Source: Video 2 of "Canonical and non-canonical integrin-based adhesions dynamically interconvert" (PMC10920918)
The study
The authors image cultured cells to ask how different types of integrin-based cell-matrix adhesion relate to each other. Canonical focal adhesions contain proteins such as paxillin; non-canonical adhesions (for example reticular adhesions, also called clathrin plaques) lack them. Both types can contain αVβ5 integrin.

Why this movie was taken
To follow three adhesion proteins together in living C2C12 mouse myoblasts, by TIRF microscopy, which images close to the coverslip. The cells carry EGFP-stonin1 (genome-edited) and were transiently transfected with mCherry-paxillin and β5 integrin-iRFP; they were cultured for 48 h before imaging. No drug treatment is stated. Panels, left to right: paxillin (focal adhesion marker), stonin1 (used by the authors as a marker of non-canonical adhesions), merge (paxillin magenta, stonin1 green), and β5 integrin (the adhesion receptor subunit). Single channels are grey. One frame per 10 min, 0 to 120 min. The movie legend gives the scale bar as 10 µm, but the matching figure legend mentions both 10 and 2 µm, so the scale is uncertain.

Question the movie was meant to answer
Does the amount or distribution of each of the three proteins at these adhesions change over time, and how do they compare?

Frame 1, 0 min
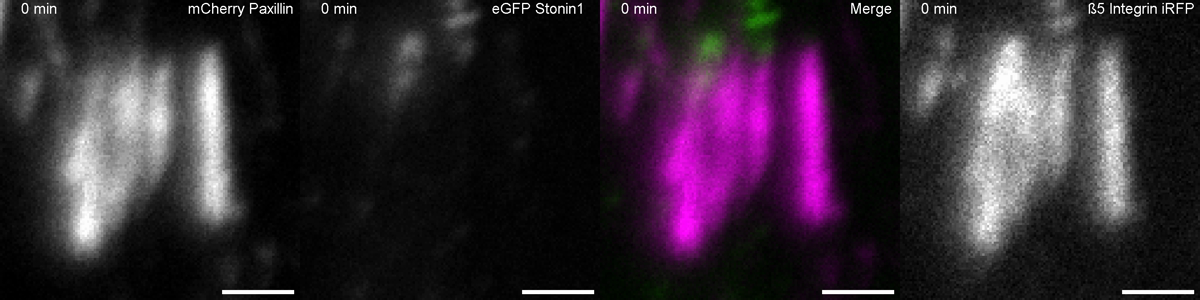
This is the underside of a C2C12 myoblast, where αVβ5 integrin receptors span the membrane and grip the matrix. In focal adhesions, talin links the integrin tails to actin, and paxillin joins as a scaffold. These contacts carry actomyosin tension and usually turn over within minutes to an hour or so. The same receptor can also sit in clathrin-rich reticular adhesions, which lack paxillin and bear little actin-based force. Stonin1, related to endocytic adaptors, marks this second class here. The movie asks whether a site keeps its identity over two hours, or whether paxillin and stonin1 change while β5 integrin stays or leaves.

At the start, the cell is held mainly by large, mature-looking focal adhesions: a broad cluster of fused parallel streaks and a separate straight bar, both rich in paxillin and β5 integrin. Their shared elongation suggests pull along a common stress-fibre axis, though actin is unlabelled. Stonin1 is nearly absent from them and collects in patches at one end of the cluster and just beyond it. In the cluster-end patch β5 integrin is as strong as anywhere, while paxillin is only about half its level in the rest of the cluster; the patches beyond hold moderate integrin and almost no paxillin. The receptor therefore already spans a graded boundary between two molecular environments. Whether the stonin1 patches replace focal adhesion or formed independently cannot be judged from one time point.

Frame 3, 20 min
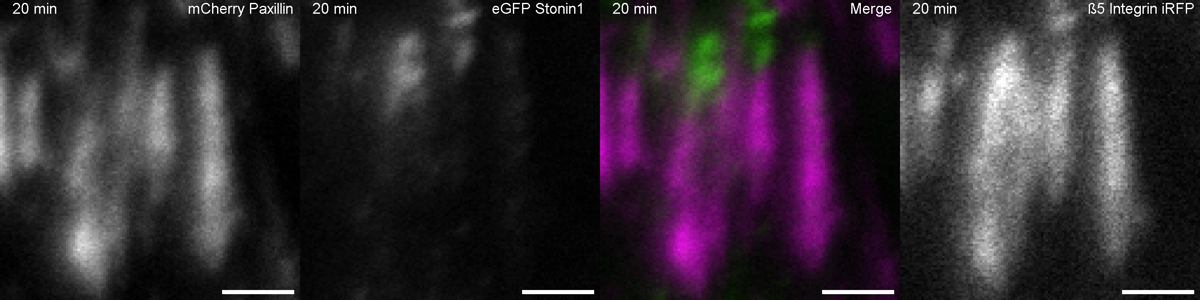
The large focal adhesions lose paxillin near one end while growing at the other. The bar and the cluster each lengthen by roughly a sixth at their far ends within 20 min, adding both paxillin and β5 integrin, while their near ends stay fixed to the matrix. Behind this growth, the cluster thins its paxillin through the interior and the end nearest stonin1, breaking the fused mass into separate streaks, and keeps much of its integrin. Bleaching may add to the dimming but cannot explain it all, since neighbouring small adhesions gain paxillin over the same interval.

Stonin1 rises mainly in the patch at the cluster's end, already by 10 min, and reaches a little further into the zone where paxillin is falling and integrin stays strong. In fibroblasts, stonin1 also gathers on focal adhesions that are disassembling (PMC4600748), so its arrival alone could mean ordinary turnover; the retained integrin is what favours local remodelling. Perhaps tension drops and talin–actin links loosen, letting endocytic adaptors in. Integrin molecules could still be exchanging there, and most of the paxillin-depleted interior has gained only faint stonin1.

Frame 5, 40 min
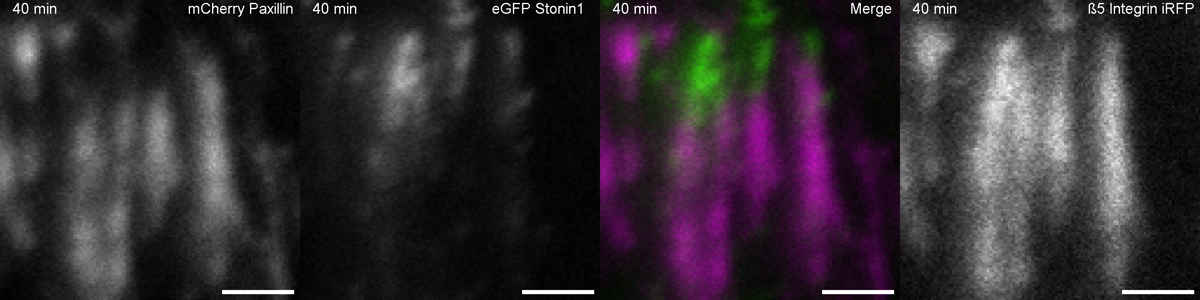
The large adhesions are handing over β5 integrin sites from paxillin to stonin1 progressively, from one end. In the cluster, paxillin retreats further toward the opposite tip while stonin1 advances into the vacated zone, where integrin stays strong. The straight adhesion now follows the same course: stonin1 appears at its near end by 30 min and strengthens by 40 min, as paxillin there recedes but integrin persists. This repetition strengthens the case for in-place conversion over independent patches that merely lie nearby. Paxillin and integrin meanwhile keep extending at the far ends of both the cluster and the bar, and the paxillin-rich body of the middle streak between them shifts the same way. The focal adhesions are therefore probably growing or sliding away from the stonin1 zone and leaving receptors behind, since the integrin near ends do not move.

The smaller neighbouring adhesions behave differently. One loses paxillin and much of its integrin together by 30 min, and a compact contact rich in both appears nearby by 40 min with little stonin1. Disassembly therefore need not lead to conversion; perhaps a dense, retained integrin pool is required.

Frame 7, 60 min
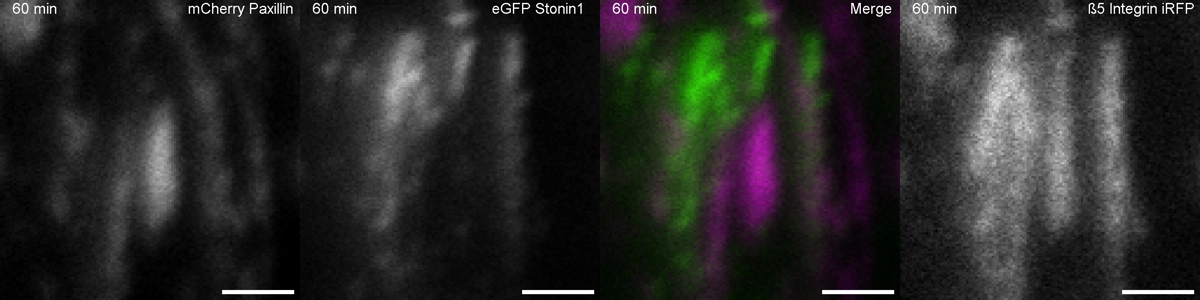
The conversion now runs along most of the straight adhesion. Its paxillin retreats from the near end by 50 min, then drops sharply along the whole length by 60 min. Stonin1, confined mainly to the near half at 50 min, now reaches faintly down most of the bar. β5 integrin dims by about a quarter and keeps the bar's main body, but the recently extended far tip begins to pull back, losing integrin with paxillin by 60 min. In the cluster's outer flank, paxillin falls steadily while stonin1 climbs over the same frames, forming a clear streak by 60 min. Paxillin usually reaches half its starting level before stonin1 becomes strong, but stonin1 has often begun to rise by then. The two exchanges therefore overlap; scaffold loss might expose integrin tails to endocytic adaptors, or adaptors might help displace the scaffold.

The middle streak is the exception: its paxillin intensifies by 50 min and is still strong at 60 min, while its paxillin-rich body and far integrin edge shift further away from the near end, where stonin1 stops. Sliding or directional growth therefore still fits this streak. Each adhesion seems to change on its own schedule, perhaps set by local tension, and bleaching cannot explain such selective loss. At the cluster's far end, by contrast, paxillin fades over persisting integrin, so the scaffold there mostly leaves in place.

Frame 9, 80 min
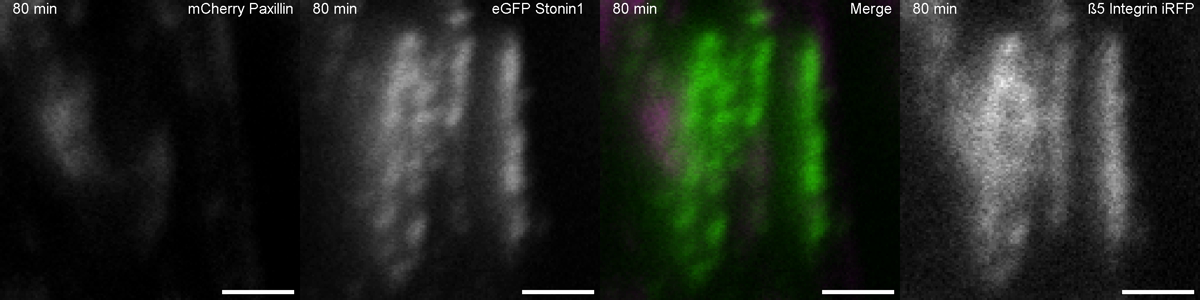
The remaining focal adhesions are losing their scaffold, and the straight adhesion has become a stonin1-rich contact along most of its length. Its stonin1 fills in by 70 min and strengthens by 80 min over a still-strong β5 integrin bar, with little paxillin left. The middle streak proves delayed rather than exempt: its paxillin falls by more than half by 70 min and is faint by 80 min. Stonin1 rises through its central part over the same frames, so the exchange is concurrent at this sampling. Its far half gains only weak stonin1 while its integrin dims, so conversion there may be incomplete.

In the cluster, stonin1 spreads toward the far end as separate patches, as if adaptors assemble at many local sites on retained receptors. Retention has limits: the far tip of the cluster loses integrin as well as paxillin by 70 min, and the bar's tip finishes pulling back. These were the ends added during the first 40 min, so the newest parts of the adhesions probably disassembled.

A broad paxillin-rich contact strengthens beside the cluster by 70 min, with diffuse integrin and little stonin1. The cell can therefore still recruit paxillin locally, which argues against bleaching alone.

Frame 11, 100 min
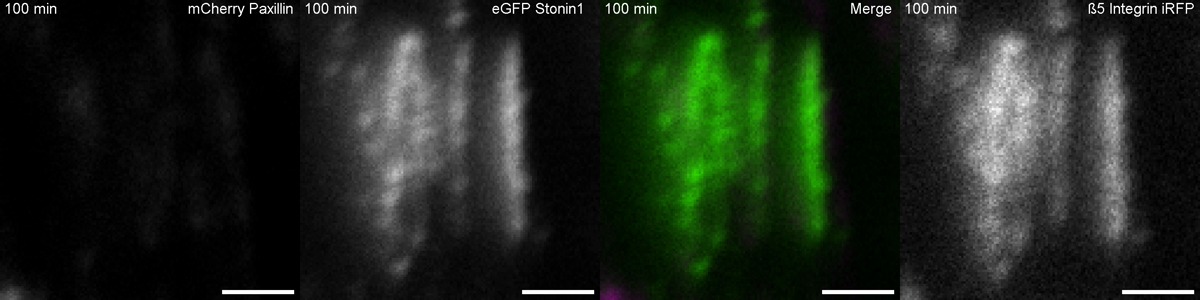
The converted sites keep loading stonin1 onto retained β5 integrin, now with almost no paxillin. In the straight adhesion, stonin1 rises by about a fifth and evens out from separate patches into a nearly continuous bar, while its integrin changes little. This suggests that local adaptor assemblies have spread or merged on a stable receptor platform, whose integrin molecules may still be exchanging.

The broad paxillin-rich contact beside the cluster was short-lived: it shrinks by 90 min and is barely detectable by 100 min. Its diffuse integrin also recedes at the outer edge, whereas small stonin1 patches appear along the side nearest the cluster, so loss and conversion may be happening within one contact. The middle streak gains stonin1 through its central part but remains incomplete, with continuous but dim integrin and only weak stonin1 in its far half; low receptor density may limit adaptor recruitment.

A paxillin spot with some integrin appears at the field's edge by 100 min, so bleaching alone cannot explain the near-complete loss here.

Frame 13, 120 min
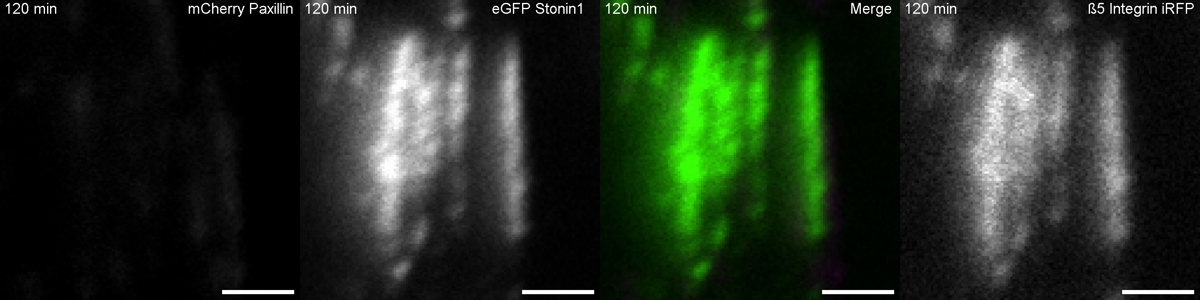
The cluster is still loading stonin1 after paxillin has almost gone, whereas the straight bar has levelled off. Stonin1 in the cluster rises by about a fifth by 110 min, mainly in its middle and outer flank, and by another quarter by 120 min, now at its starting end too. The total gain is about half, while β5 integrin there rises only about a tenth. The straight bar hardly brightens, so a uniform focus or exposure shift cannot explain the rise, though uneven illumination might contribute. More adaptor per receptor therefore probably accumulates as endocytic assemblies mature, without matching receptor recruitment. Small integrin contacts near the cluster's starting end also gain stonin1.

The middle streak resolves into two fates: its near half keeps integrin and strengthens in stonin1, while its far half breaks into faint remnants of both. This fits the idea that conversion needs enough retained receptor. The paxillin spot at the field's edge vanishes with its integrin.

Over two hours, β5 integrin largely outlasts paxillin, and stonin1 takes its place at most sites. Why paxillin left, perhaps through falling tension, remains untested here.

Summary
ΑVβ5 integrin grips the matrix under this myoblast in two molecular settings: focal adhesions scaffolded by paxillin, which in other work carry actomyosin tension, and paxillin-poor contacts marked by stonin1, an endocytic-adaptor relative. At 0 min, paxillin and β5 integrin filled a streaked cluster and a straight bar, with stonin1 mainly at and beyond one end of the cluster. Over the next 40 min the focal adhesions extended at their far ends, while paxillin thinned from the near end and stonin1 advanced over retained integrin, first in the cluster and then in the bar. By 60 min stonin1 reached faintly along most of the bar, while the middle streak's strong paxillin had shifted distally; it lost more than half by 70 min. By 70 min the recent extensions had largely withdrawn, losing integrin too. By 100 min paxillin was nearly gone and stonin1 outlined most former focal adhesions. Stonin1 kept rising in the cluster to 120 min with little integrin change. Falling tension is a plausible trigger, since in keratinocytes and cancer cells high contractility favours β5 in focal adhesions and low tension favours flat clathrin lattices (PMC9234671), but it is untested here.

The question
Yes, amounts and distributions change, and differently for each protein. Paxillin falls from dominant to barely detectable, with local delays and brief gains. Stonin1 rises from sparse patches to most of the retained integrin area. β5 integrin dims by about a fifth in the cluster and a third in the bar by 80 min, and persists in the main contacts despite losses at the tips. Paxillin usually falls to half before stonin1 becomes strong, but the two changes overlap, so the order does not show which drives which. The 0, 60 and 100 min frames show the exchange best; 40 min shows both markers dividing one integrin-rich area. Opposite changes argue against focus drift, though bleaching may exaggerate paxillin loss. The movie answers clearly for this region, but only partly in general: it shows one region, unquantified, without receptor tracking or a causal test. The reverse is not seen here, although companion movies show paxillin appearing on β5 sites that lacked it.

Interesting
First, conversion starts at one end: by 10–20 min in the cluster and 30–40 min in the bar, while both still grow at the other end. Existing stonin1 contacts might seed neighbouring assembly, or tension might fall there first. The direction is clear; the cause is a guess. Local myosin inhibition, with actin and clathrin labelled, could separate these.

Second, integrin extended distally by 40 min, but by 100–120 min the stonin1-positive area matches the integrin footprint at 0 min better than the extended one. Older or denser receptor sites may be preferentially retained, perhaps through firmer matrix binding, or stonin1 may simply follow whatever integrin remains. I am moderately sure of the pattern, less of the explanation. Pulse-labelling surface β5 and imaging vitronectin would test it.

Third, cluster stonin1 rises by about half between 100 and 120 min while integrin gains only about a tenth. Adaptors may load onto an existing receptor platform, or stonin1 may bind other partners; in fibroblasts it helps internalise the integrin co-receptor NG2 and gathers on disassembling focal adhesions (PMC4600748). I am fairly sure of the rise. Ratio measurements, β5 photobleaching recovery and stonin1 mutants unable to bind partners would help; surface-β5 uptake would show whether these sites internalise integrin or hold it.

